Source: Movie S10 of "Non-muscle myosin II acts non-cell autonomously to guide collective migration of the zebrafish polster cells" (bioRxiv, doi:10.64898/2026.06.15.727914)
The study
The authors work on the polster of the zebrafish embryo, a group of about two hundred mesenchymal-like cells that migrates together towards the animal pole during gastrulation, each cell extending actin-rich protrusions. They test what non-muscle myosin II does in this migration, using dominant-negative kinases, drugs, cell transplants and live imaging.

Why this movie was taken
It accompanies the high-time-resolution imaging of actin in protrusions, and shows one protrusion in contact with a neighbouring polster cell. The cells express Lifeact-mNeongreen, which labels F-actin, shown in grey (brighter means more F-actin). There is a single close-up view after an opening title card. No inhibitor or dominant-negative construct is mentioned for this movie. A clock in seconds is printed at lower left, reading 63.36 sec in the last frame. A green arrowhead is added by the authors to point to a site of interest. No scale bar is visible in the frames supplied, and the frame interval is not stated.

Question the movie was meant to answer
How does F-actin behave over time in the protrusion and in the neighbouring cell where the two meet, and does the shape of either cell change there?

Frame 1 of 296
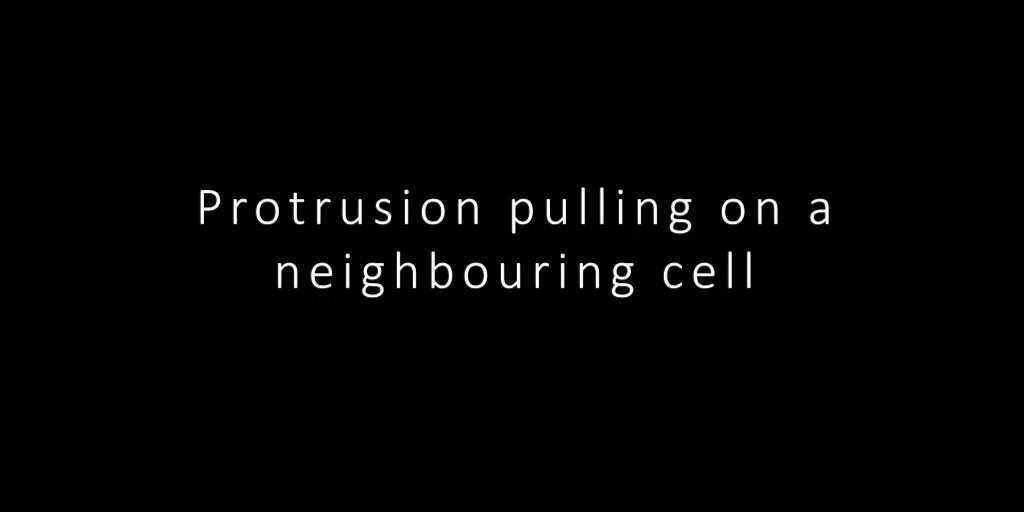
The polster is the leading group of the zebrafish axial mesendoderm, about two hundred loosely cohesive cells that crawl together towards the animal pole during gastrulation. Each cell pushes out protrusions in which actin polymerises at the front against the membrane, while the network behind it is typically moved rearward by that polymerisation and by myosin II contraction. If the protrusion adheres to something, that rearward flow can become traction. In this tissue the substrate can be another polster cell, and other work on these cells points to E-cadherin, linked to actin through α-catenin, as the likely coupling. A protrusion could therefore both move its owner and load its neighbour's cortex, a mechanical cue that may help keep the group aligned.

Lifeact-mNeongreen reports F-actin in both cells but neither myosin nor force, so pulling has to be inferred: actin moving or condensing in the protrusion, together with the neighbour's edge deforming towards it. Shortening of the protrusion alone would not distinguish pulling from simple detachment and retraction.

No cell is visible yet. The opening card reads "Protrusion pulling on a neighbouring cell", which is the authors' interpretation, so the state of the contact and its actin remains to be seen.

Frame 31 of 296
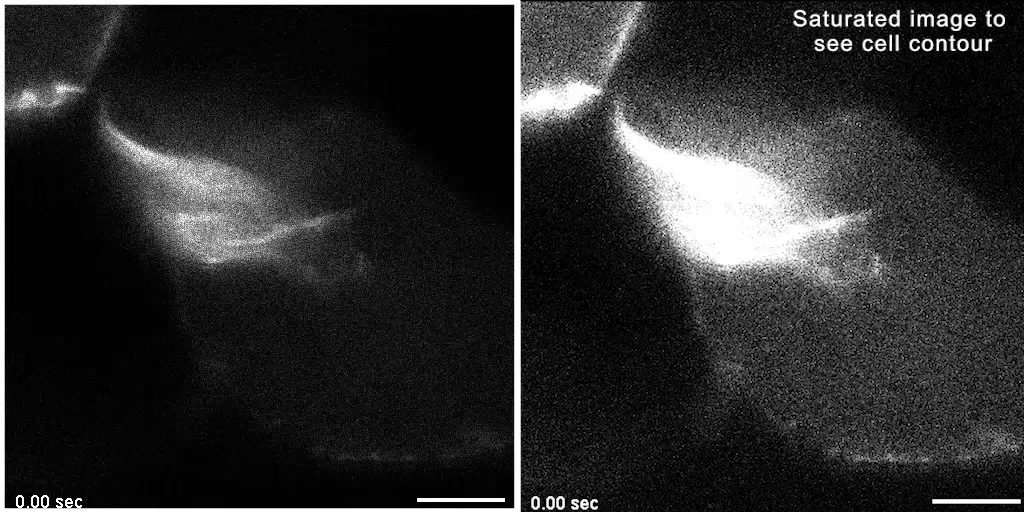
At the clock's start, the protruding cell already reaches its neighbour, with its F-actin concentrated in the protrusion while its cell body and rear cortex are much dimmer. That polarity fits local actin assembly on the side facing the neighbour. The network is not uniform: a dense curved band runs along one flank and tapers to the tip, and a thin bundle extends from the protrusion's base into the cell body. These could be cables that carry tension from the tip into the cell, but a single time point cannot show whether they are contracting.

The neighbour meets the tip at a sharp corner, where two of its actin-lined edges converge and one is especially bright. A pointed cortex would fit a pull at an adhesion there, though it could equally be the cell's existing shape. A narrow, dim gap separates the two actin networks, so adhesion is probable but not shown. This is the baseline for any deformation; the second view is the same image saturated to reveal contours, not extra F-actin.

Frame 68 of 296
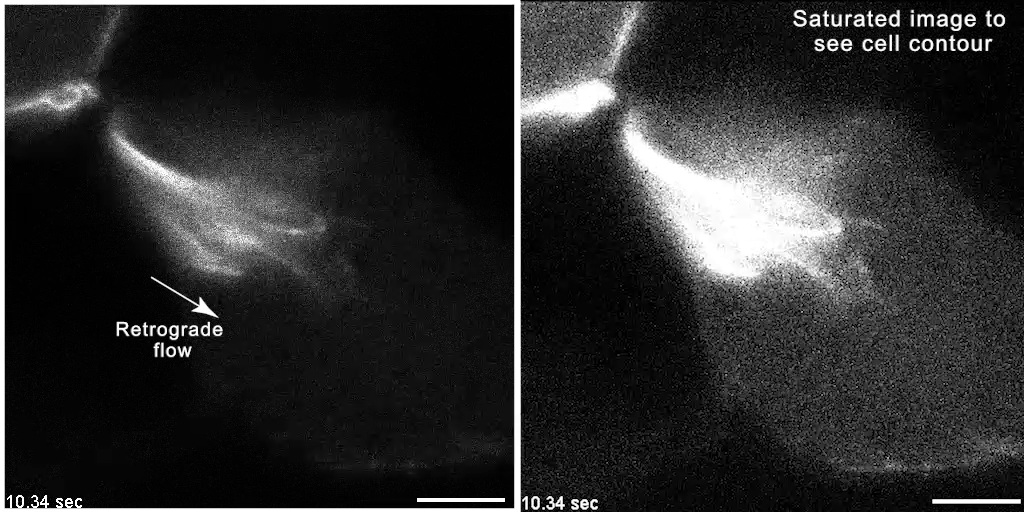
The protruding cell has begun moving its actin network rearward, and the neighbour's cortex is following. Over about 10 s, the front of the protrusion's F-actin backs away from its starting position, along the authors' "retrograde flow" arrow, while the corner of the neighbour's F-actin shifts by the same distance. The neighbour's upper edge stays put farther from the contact, so this is local stretching rather than drift of that whole cell. Moving together across the persistent dark gap, the two networks behave as if adhered, which strengthens the case for pulling.

The diffuse protrusive network resolves into discrete strands, and its flank band straightens and brightens, as expected if filaments are aligning under tension, probably with myosin II's help. The bundle reaching into the cell body gains a bright point that stays nearly fixed while its tail beyond dims. Strands now meet there in a hairpin-like bend, perhaps because incoming actin stalls and collects at the base. F-actin also becomes denser in the neighbour's corner, which could be reinforcement or simple gathering of cortex. The protruding cell's far cortex moves away from the contact by up to half as much as the corner, so whole-cell movement may contribute.

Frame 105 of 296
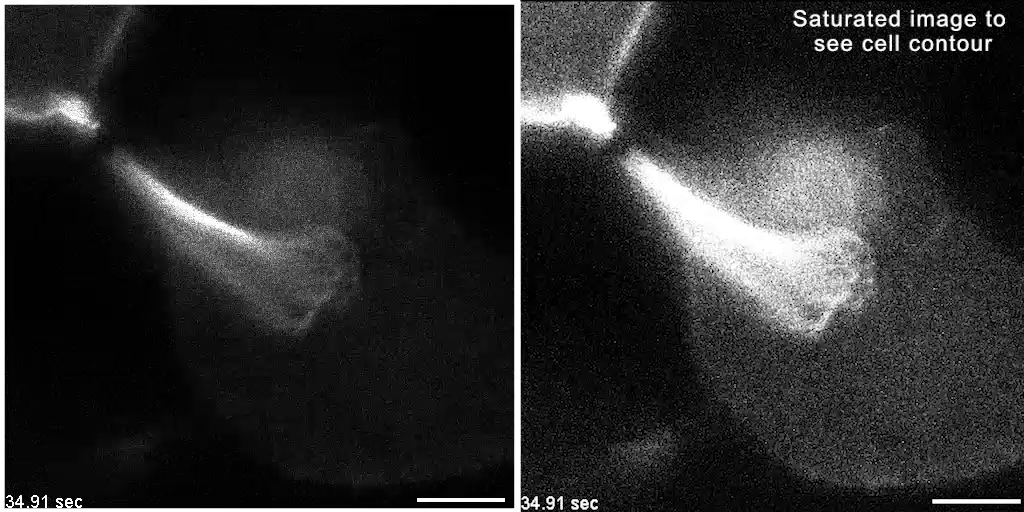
The protruding cell keeps hauling its actin rearward for another 25 s, and the contact probably holds. The neighbour's corner is drawn along by most of the distance that the protrusion's actin front retreats; the dark gap widens only slightly, mainly after about 23 s, so the corner begins to lag a little or the tip's actin thins. Simple detachment and retraction would have left the corner behind. The neighbour's edges farther away and the protruding cell's far cortex also shift, though much less than the corner, so some drift or whole-cell movement is included.

In the neighbour, F-actin at the corner gathers into a compact, bright cluster, which the authors mark from about 20 to 27 s, and then draws out into a point aimed at the protrusion. Their caption describes the marked sites as buckled cortex, so the cluster may be folded edge seen piled up. Local reinforcement under load could look similar.

Within the protrusion, the spread strands merge into a tapering wedge with one long, bright flank cable, while the rest dims. The hairpin-like bend disappears as arriving actin collects in small loops at the base, probably where it slows, buckles and disassembles. Myosin II could be driving this compaction, but it is not labelled.

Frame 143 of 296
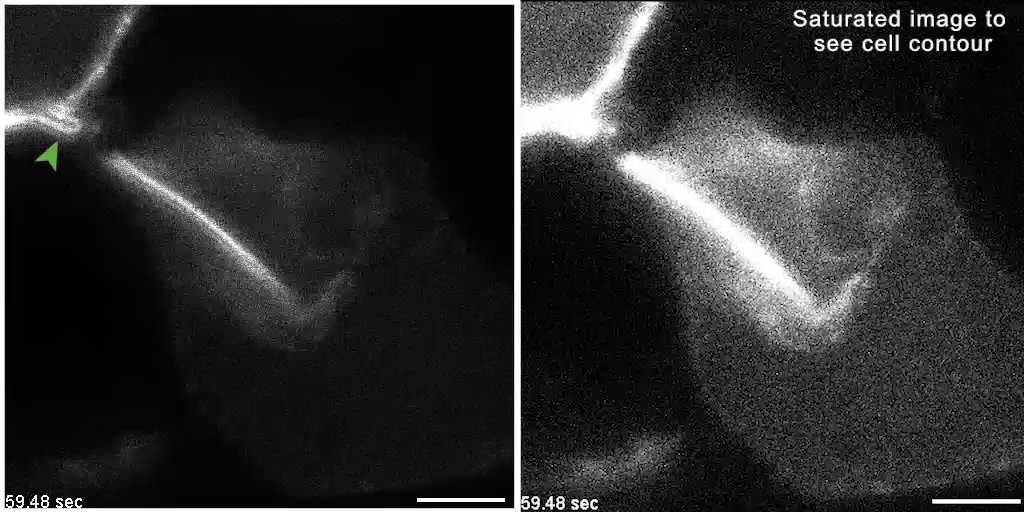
The protruding cell has condensed its actin wedge into one narrow cable. The tip's retreat stalls, and after about 50 s the tip creeps back toward the neighbour, so the dark gap narrows. The cable straightens by about 50 s and then bows slightly the other way; its inner end keeps moving deeper into the cell until about then, so it lengthens rather than shortens. The loose actin loops at the base draw together into a hook. Filaments are probably being bundled, under tension at least until the cable straightens, although disassembly of the dim network around the cable could contribute. From about 54 s a faint lobe of actin spreads beside the cable toward the neighbour, perhaps a new protrusion, while a diffuse actin patch above the base fades.

The neighbour's lower cortex folds, and the authors' arrowhead follows the kink toward the contact, where it ends as a tight loop. Cortex therefore appears to be drawn toward the adhesion, consistent with sustained pulling early on, though a slackening edge could buckle similarly. The compact actin cluster loosens and the point blunts, while both edges brighten strongly and the neighbour's cortical F-actin in view rises by well over half. Redistribution within view cannot supply that; new assembly, inflow from farther along the cortex or a focus change could.

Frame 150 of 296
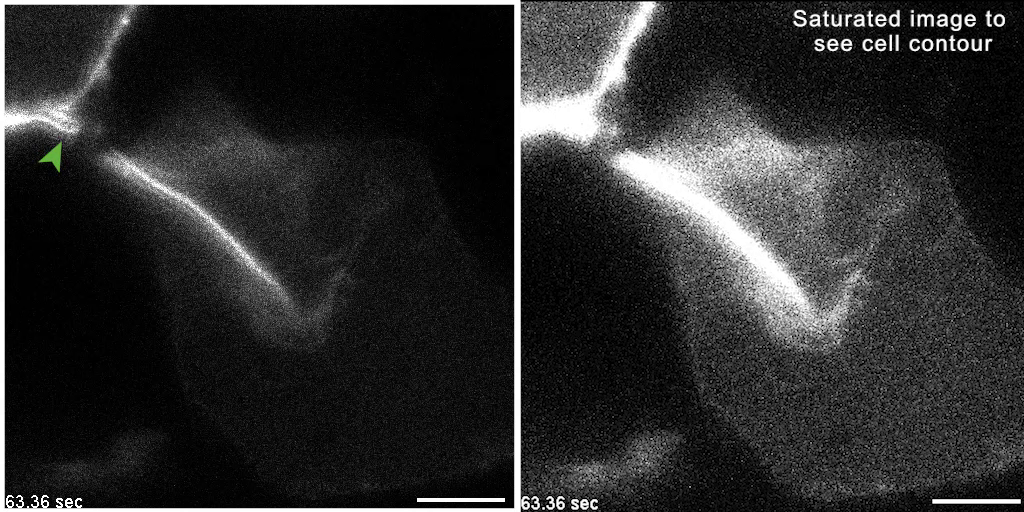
The protruding cell is no longer reeling in its neighbour appreciably, but the two remain in contact. Over these 4 s the cable's tip holds its place, or edges slightly toward the neighbour, and its base barely moves, while its middle bows further toward the faint actin lobe. A cable under simple end-to-end tension should straighten, so the bowing suggests that tension has eased or that the attached network pulls or pushes it sideways. This tempers the earlier reading of bundling under sustained tension. The lobe itself sharpens into a small peak at the free edge, consistent with fresh actin assembly and a new protrusion starting as the old one is spent.

In the neighbour, the folded cortex creeps only slightly closer to the contact and does not spring back, so the deformation outlasts the fast retrograde flow. That fits a surviving adhesion, although slow cortical relaxation could also preserve the shape this briefly.

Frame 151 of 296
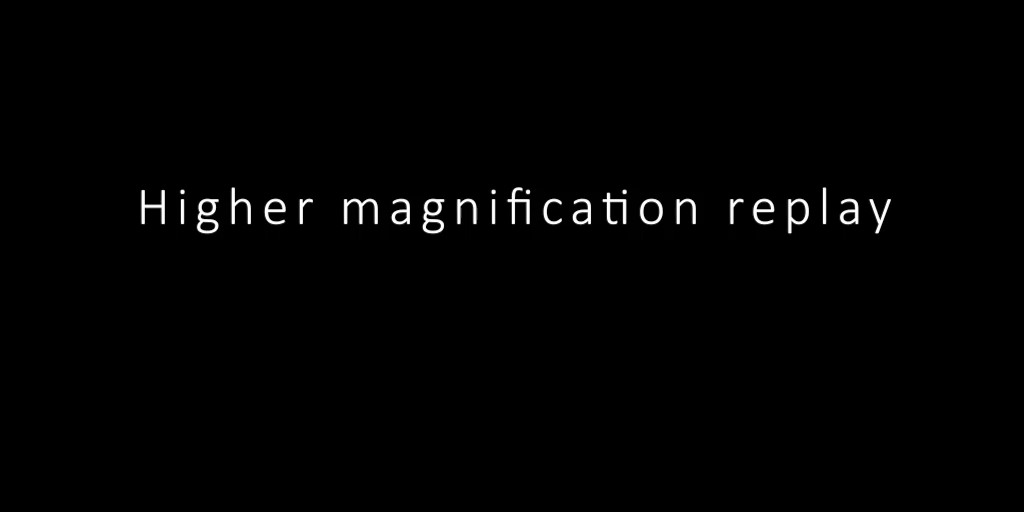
The cells do nothing new here: the recording ended at 63.36 s with the protrusion and its neighbour still together, and this card announces a magnified replay. What follows is therefore the same pull seen again, not a second contraction cycle or an independent repeat.

The contact was never seen to break, so the neighbour's cortex had no chance to recoil. That leaves open how much of its final shape was elastic stretch held by tension and how much was lasting cortical remodelling.

The closer view may help with order at the contact. If the neighbour's corner moves before its F-actin brightens, a response to load becomes more plausible, though gathering of existing cortex would remain possible. If F-actin rises first, the neighbour may be contracting or reshaping its own cortex. Neither order would identify myosin II or the adhesion molecules, which are unlabelled.

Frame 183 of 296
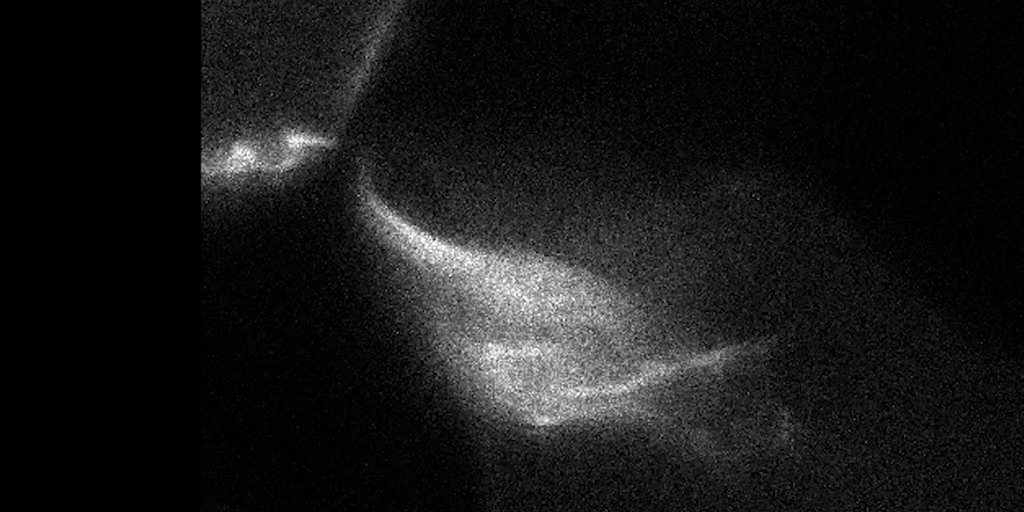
Neither cell changes here: the replay returns to the starting state and enlarges it, so the protrusion's apparent growth is only the zoom. What it adds is a clearer view of both actin networks before the visible pull.

The neighbour already carries several bright F-actin clumps along the lower edge of its corner, while its upper edge is thin and dim. The compact cluster seen later could therefore form partly by gathering actin that was already there. This weakens the case for reinforcement triggered by the pull, although earlier loading of the contact could have built the clumps.

The protruding cell's flank band thins out just short of that corner, and its other flank is more diffuse. If adhesion lies in the dark gap, this band is the likeliest path for force, and may be the precursor of the later cable. Behind it, a broad, fine meshwork contains only a few distinct streaks, as expected of a largely branched network not yet bundled.

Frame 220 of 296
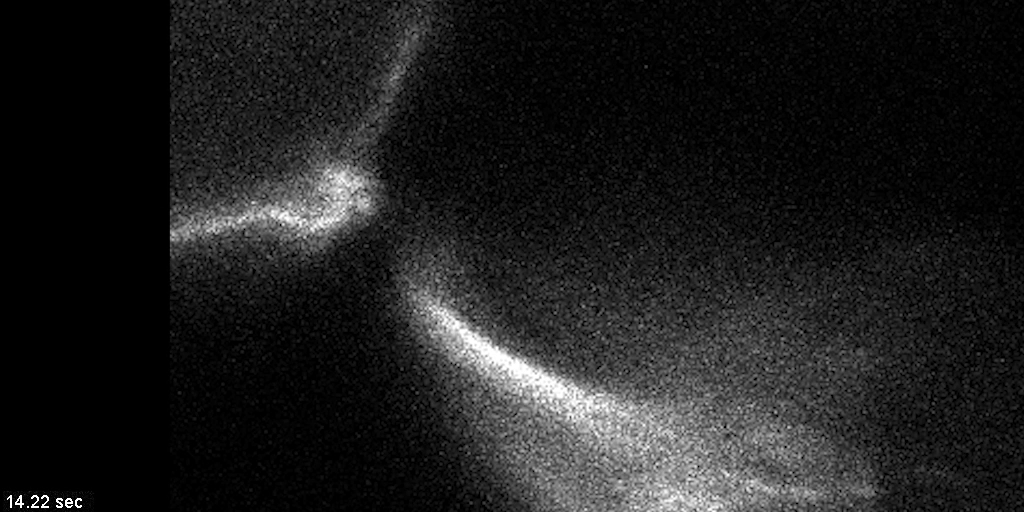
The neighbour's cortex is drawn toward the contact as the protrusion starts to pull, and the enlarged replay suggests where the bright corner cluster comes from. Between about 3 and 14 s, F-actin clumps along the neighbour's lower edge shift toward the corner faster than the corner itself advances. They merge into a ring with a dark centre and then a compact knot, leaving a thinner, smoother edge behind. The ring looks like cortex folding on itself as it is gathered, by pulling or by the neighbour's own contraction. The corner gains roughly three times more F-actin than the adjoining edge in view loses, however, so inflow from farther away, new assembly or focus must add to the gathering. Corner movement and actin rearrangement both show by 6.5 s, so their order is unresolved.

In the protruding cell, the flank band narrows, brightens and straightens as its bright end retreats slightly, consistent with filaments bundling under tension. Faint actin persists ahead of that end, so the brightest cable is not the whole link to the contact; it could be residual network or fresh assembly. Near the base, by 10 s, an incoming strand and the basal bundle meet at a bright point in a hairpin-like bend, as expected if rearward-moving actin stalls there; whether one bundle folded or two strands joined is unclear.

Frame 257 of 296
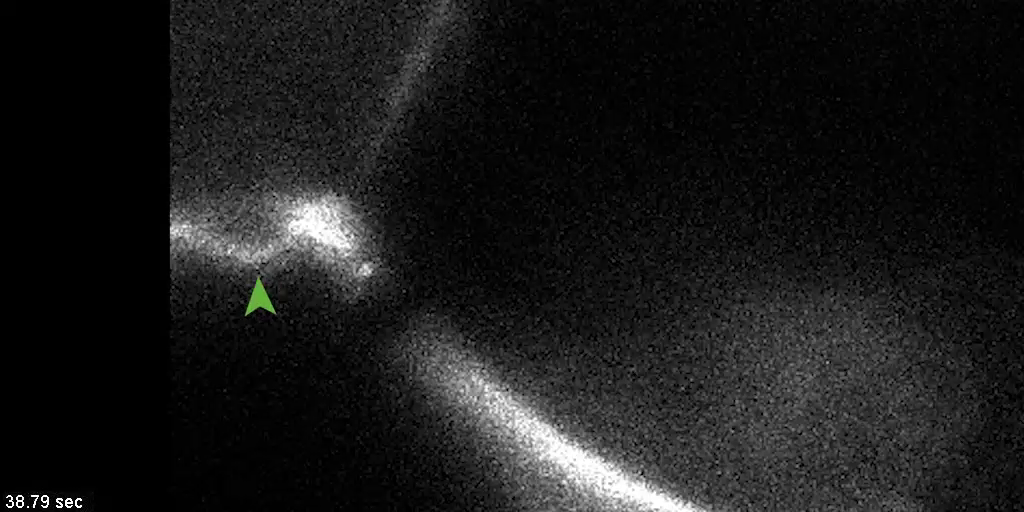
The neighbour's corner is still being drawn toward the protrusion, and the enlarged view shows its cortex reorganising as it moves. As the ring the authors point to collapses, F-actin shifts to the corner's lower side and forms a beak aimed at the protrusion by about 27 to 31 s. By 39 s most of it sits in a bright mass behind the tip, with only a small spot nearest the contact. The upper edge fades near the corner, as stretched or depleted cortex would. The lower edge starts to bend from about 31 s, after the beak forms, so this folding follows displacement. That fits a delayed response to the pull, though the neighbour's own contraction could also fold it.

In the protruding cell, the side meshwork clears while one cable thickens and its brightest part moves rearward, leaving a dimmer, broader end near the contact. Continued flow with bundling would do this, as would actin loss at the tip. The dark gap widens modestly, by far less than either side has moved, so the two cells still behave as coupled, though perhaps with some slip.

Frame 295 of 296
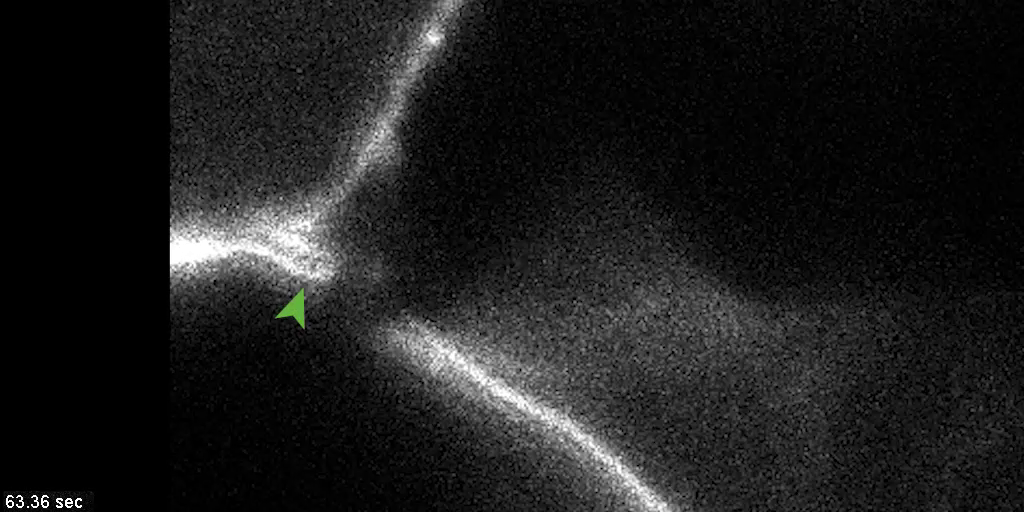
The pull has largely run its course, and the neighbour's cortex keeps reorganising as the load probably eases. From 39 s the kink in its lower edge advances steadily, slowing after about 57 s, but the bright cortex ahead of it also draws back slightly from the contact, so the fold has closed into a loop by about 58 s. The spot at the tip dims to a faint patch, which may be a weak remaining link to the contact. Because the cortex ahead retreats as the kink advances, slackening or the neighbour's own contraction could fold the edge as well as pulling.

From about 46 s, the compact corner mass loosens while both edges brighten markedly. The neighbour's cortical F-actin in view rises overall, so spreading of the mass alone cannot explain it; new assembly or inflow is likely. Both cells' cytoplasm stays equally bright, which argues against a change in display, but edges sharpen in both cells, so focus drift may contribute.

In the protruding cell, the cable thins, its tip creeps toward the neighbour and the gap narrows again; the cable bows after 54 s, as the faint lobe spreads beside it. Renewed assembly would explain this better than continued retraction.

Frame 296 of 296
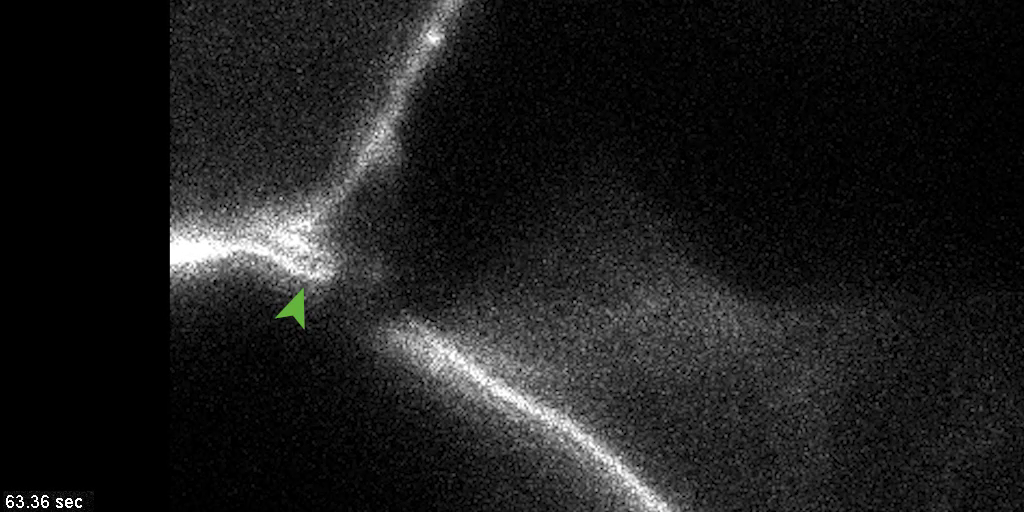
Neither cell changes here: the clock is held at 63.36 s, so this is the same moment repeated and says nothing about whether the contact has stabilised. The recording ends with the neighbour's cortex still folded beside the contact, the protrusion's F-actin condensed into one cable, and only faint actin between them.

Taken together, one protruding cell drew its actin front back for roughly 35 to 40 s while its neighbour's corner followed across a gap that widened only modestly; actin farther inside kept moving rearward until nearly 50 s. That is best explained by retrograde flow coupled, perhaps with some slip, through an adhesion, probably cadherin-based, that pulled on the neighbour. The neighbour answered with gathering, buckling and later enrichment of its cortical F-actin, partly outlasting the tip's retreat. Whether it also contracted actively, and whether myosin II powered this pull, cannot be decided from Lifeact in a single contact. The study's other movies make myosin plausible: Myl12.1-EGFP accumulates in a polster protrusion (Movie S6), and after laser cutting the wild-type cell's front retracts further than in the DN-MLCK and DN-ROCK examples (Movie S9). Cutting a protrusion during such a contact would test whether the neighbour recoils.

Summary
Polster cells migrate by extending protrusions that assemble actin at the front and move it rearward; adhesion to another cell can turn this flow into a pull. Here a protrusion already reaches its neighbour at the start. From about 0 to 35 s, its F-actin front retreats and its broad meshwork compacts into a wedge with a bright flank cable, while arriving actin collects in loops at the base. The neighbour's corner follows most of the way, across a dark gap that widens only modestly after about 23 s, as expected if the cells adhere. F-actin clumps along the neighbour's edge merge into a ring and a knot by 14 s, probably buckled cortex, and form a beak by about 27–31 s. From 35 to 50 s the tip stalls, actin farther inside still moves rearward, and the wedge becomes one cable. The neighbour's lower cortex bends and folds into a loop by about 58 s, while its corner mass loosens and its edges brighten strongly. After 50 s the cable's tip creeps back, the cable bows, a faint lobe spreads beside it and part of the neighbour's cortex draws back, so tension has probably eased. The second half replays the same event enlarged.

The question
Partly answered. The protrusion's F-actin moves rearward and condenses from meshwork to cable (frames 31, 68, 105, 143). The neighbour's F-actin gathers and buckles at the contact, then increases along its edges (frames 220, 257, 295). Both cells change shape: the neighbour's corner is drawn out and its lower edge later folds (frames 68, 105, 143, 295), while the protrusion's actin-rich region narrows. These descriptive points are clear. That the protrusion pulls is the best explanation, because the corner and the actin front move together, but force, adhesion and myosin II are unlabelled, the protruding cell's far cortex also shifts early on, and the neighbour may contract. This is one contact, and focus drift may affect the late brightening.

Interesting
1. The neighbour's F-actin clumps move toward the contact faster than its corner advances (3–14 s), and the corner gains roughly three times more F-actin than the adjoining edge in view loses. Its cortex may be flowing along the membrane, with added assembly or inflow from out of view. The movement is fairly certain, its cause and the extra actin's source are not. Test: track membrane, F-actin and myosin II together in volumes, with myosin inhibited only in the neighbour.

2. In the protruding cell, strands meet in a hairpin-like bend by 10 s, then loops and a hook form at the protrusion's base. The base may be where flow slows, filaments buckle and actin is recycled. Similar loops lie at the base of wild-type and DN-MLCK protrusions in the study's flow movie (Movie S8), so they need not depend on pulling a neighbour or on full myosin activity. The loops are clear; disassembly is a guess. Test: photoactivate actin at the tip and follow its lifetime, with and without cofilin or myosin II perturbation.

3. A faint lobe spreads beside the cable as its tip creeps forward and the cable bows (after about 50 s), while a diffuse actin patch nearer the base fades. Falling tension might permit renewed protrusion, or the lobe might be drifting into focus. Confidence is low. Test: image volumes over several cycles, and cut the cable to see whether a lobe follows.

